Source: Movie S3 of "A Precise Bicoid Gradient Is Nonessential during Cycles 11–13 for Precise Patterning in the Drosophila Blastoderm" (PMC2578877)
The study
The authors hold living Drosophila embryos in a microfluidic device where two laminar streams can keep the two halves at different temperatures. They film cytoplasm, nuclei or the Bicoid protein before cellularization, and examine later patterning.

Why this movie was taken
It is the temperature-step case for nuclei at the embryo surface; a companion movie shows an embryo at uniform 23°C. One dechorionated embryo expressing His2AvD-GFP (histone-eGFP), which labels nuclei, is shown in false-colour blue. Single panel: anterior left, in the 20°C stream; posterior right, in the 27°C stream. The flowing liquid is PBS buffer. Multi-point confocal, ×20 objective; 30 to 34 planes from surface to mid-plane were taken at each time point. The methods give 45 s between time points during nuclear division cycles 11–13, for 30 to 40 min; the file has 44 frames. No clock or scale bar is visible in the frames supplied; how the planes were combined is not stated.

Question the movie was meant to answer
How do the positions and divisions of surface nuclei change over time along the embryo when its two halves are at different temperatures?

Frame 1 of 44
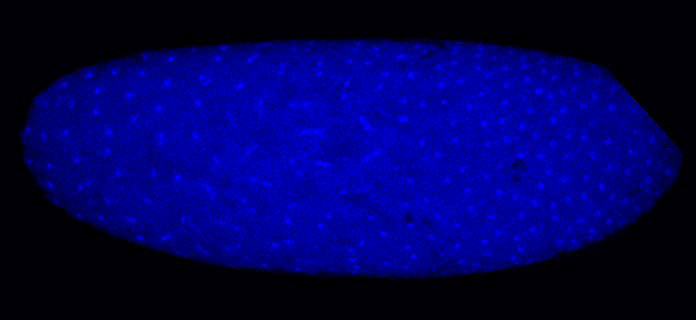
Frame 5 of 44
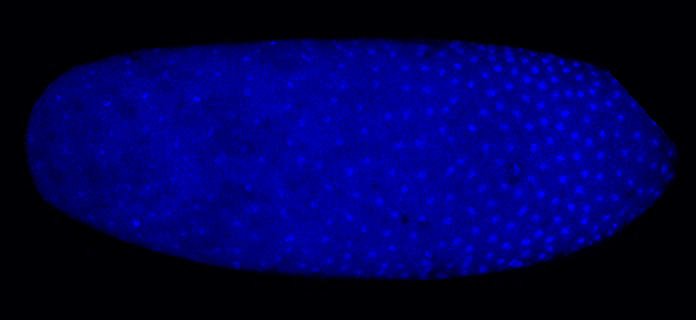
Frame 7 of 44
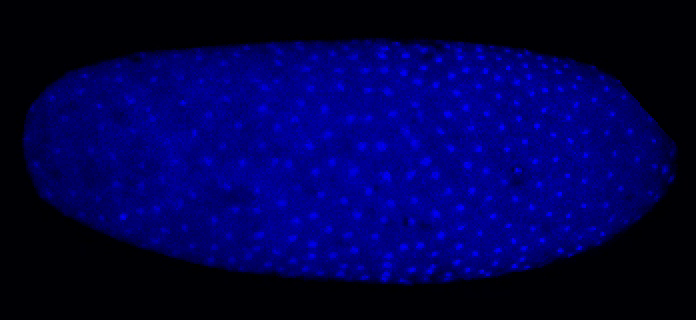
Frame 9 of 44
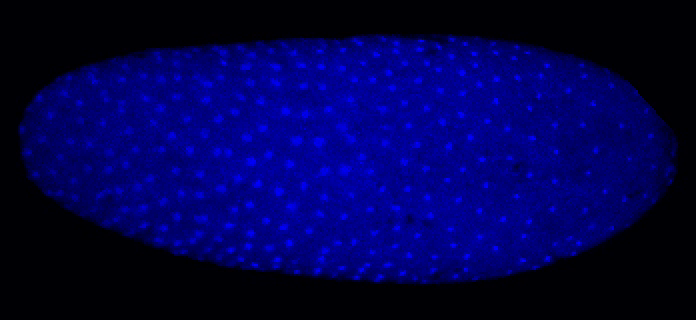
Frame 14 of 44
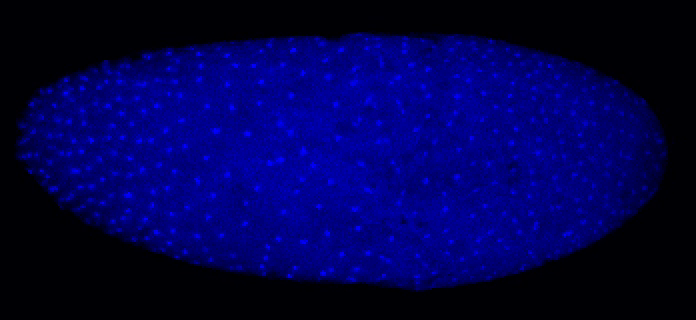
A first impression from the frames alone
Nuclei shuttle along the embryo as a sheet, toward whichever half is in interphase. The frames show five alternating runs: backward in 1-4, forward in 5-12, backward in 13-21, forward in 22-31 and backward in 32-44. Dark surface marks stay within about 1% of embryo length. The sheet moves posteriorly while posterior nuclei are large and round and anterior ones compact, and forward when the states are swapped. My earlier notes put uniform 23°C movement at no more than about 2% per frame, with mid-embryo almost still. Cell-cycle-linked cortical contraction and flow are known in other work. Inference: a phase lag turns the normally symmetric contraction into an end-to-end oscillation. Myosin, Cdk1 and deep flow were not imaged.

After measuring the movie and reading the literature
Surface nuclei swing toward freshly divided end
In one fly embryo kept cool at one end and warm at the other, the layer of surface nuclei slid back and forth, each time toward the end that had just divided, which does not fit the authors' suggestion that newly divided nuclei are pushed out by crowding.

Limits first. There is no reversed step, no myosin or Cdk1 image and no inhibitor, so the cause is untested. The full phase rule rests on one embryo, and one of its tests failed.

The swing is real. Tracking gives five runs with reversals after frames 4, 11, 21 and 30; virtual tracers swing up to about 27% of length and come nearly back. Marks and outline stay put. The source paper already plots this for the same embryo in Fig 2D-F, overlays division phase in Fig S3 and shows the frames in Fig S11.

What differs is the cause. The authors propose that the half that divides becomes overcrowded and pushes nuclei away. Yet after the posterior divides at frames 11-13, the sheet moves into it for about nine frames; its count goes from 12 to 23 by division and to 41 by inflow. The second posterior division shows the same inflow. In 3 of 3 intervals between anaphases at opposite ends, about 90% of velocities point to the half that has just left mitosis. 'Interphase half' is too loose, since posterior nuclei are still interphase when the sheet turns away.

Locally, stretch precedes anaphase at 14 of 14 positions in both divisions. Convergence follows at 14 of 14 in the first division but at 6 of 14 in the second, where five anterior positions run off the movie and three near mid-embryo stay near zero. Phase from Fig S3 explains 59% of strain variance against 8% for a mirrored map. Phase from daughter pairs explains 50% against 4%; phase from spot size fails, 6% against 16%.

Controls. In the uniform embryo, 3 of 3 tracked divisions move each half a little toward its own pole, but during anaphase and telophase, which also fits spindle pushing. A small shift at frames 51-53 has no visible division. In pre-cycle-10 cytoplasm, left and right tracers oppose each other at uniform temperature and move together in the step, one embryo each. This suggests that a lag converts a two-ended movement into a one-way one without a full layer of surface nuclei. S4 shows a brief shift toward the dividing end; S6 is weak.

Contraction after mitotic exit remains the best explanation (about 60%), spindle pushing next (about 25%). Wave-linked collective displacement is known in uniform embryos and contraction-driven flow in cycles 4-6. What is left is a forced case of a known coupling, with a direction that argues against the published crowding account.

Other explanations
1. Crowding pressure after division (source paper), about 0.1 as main driver. For: motion tracks division; ends differ in density. Against: inflow to the just-doubled posterior in 2 of 2 posterior divisions; velocity against density gradient r +0.20, the wrong sign. Caveat: at other lags the correlation turns negative (to -0.29), and flow itself changes density, so only the order of events is a strong test. May aid the return.
2. Spindle elongation or daughter-aster repulsion at the front ('yo-yo', recalled, not read), about 0.25 as main driver. For: sign flips at anaphase; S2 shifts coincide with anaphase/telophase; S4 has a 5-9 px backward jump travelling with the front. Against: convergence lasts 3-5 min after first-division anaphase; stretch begins about 6 min before; S1 swings before a full surface layer.
3. Convection or stream shear, about 0.02: four reversals under a constant step.
4. Drift, roll or lattice aliasing, about 0.01: fixed marks, dominant peaks.
5. Phase rule produced by the Fig S3 readout, about 0.07: pair-based timing supports it, spot-size timing does not.

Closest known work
Nearest opened: PMC3813724. Uniform embryos; nuclei move collectively along the long axis after metaphase and after anaphase, following mitotic wavefronts ('breathing mode'). Same wave-displacement coupling; no temperature step, no end-to-end swing.
PMC2578877 (source, opened): same oscillation and phase overlay, opposite causal story.
PMC10645513 (opened): model of cortical-contraction-driven flow in cycles 4-6, citing Deneke et al. 2019.
PMC6499673 (Deneke 2019): attempted, not available.
PMC5636809 (abstract only): Cdk1 removal triggers travelling myosin contraction in starfish oocytes.
Lv et al. 2020 yo-yo movement: from memory, not found; could narrow novelty further.
Left as new: in this step embryo, the measured direction toward the half just out of mitosis, against the published crowding account.

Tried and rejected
Tracking with a 32 px limit saturated, replaced. A long run returned nothing, repeated per movie. Spot-size timing failed as a phase marker. Blind pair timing had outliers (positions reading 8, 9, 27), so only its linear fit was used. S6: near-zero readings from about frame 30 to 43 may be compression noise; only 10-29 and 45-48 used. My earlier statement that the second division repeated the rule in both halves was too wide and is withdrawn. Interior flow and dorsoventral strain not measured. The 45 s interval is from Methods.

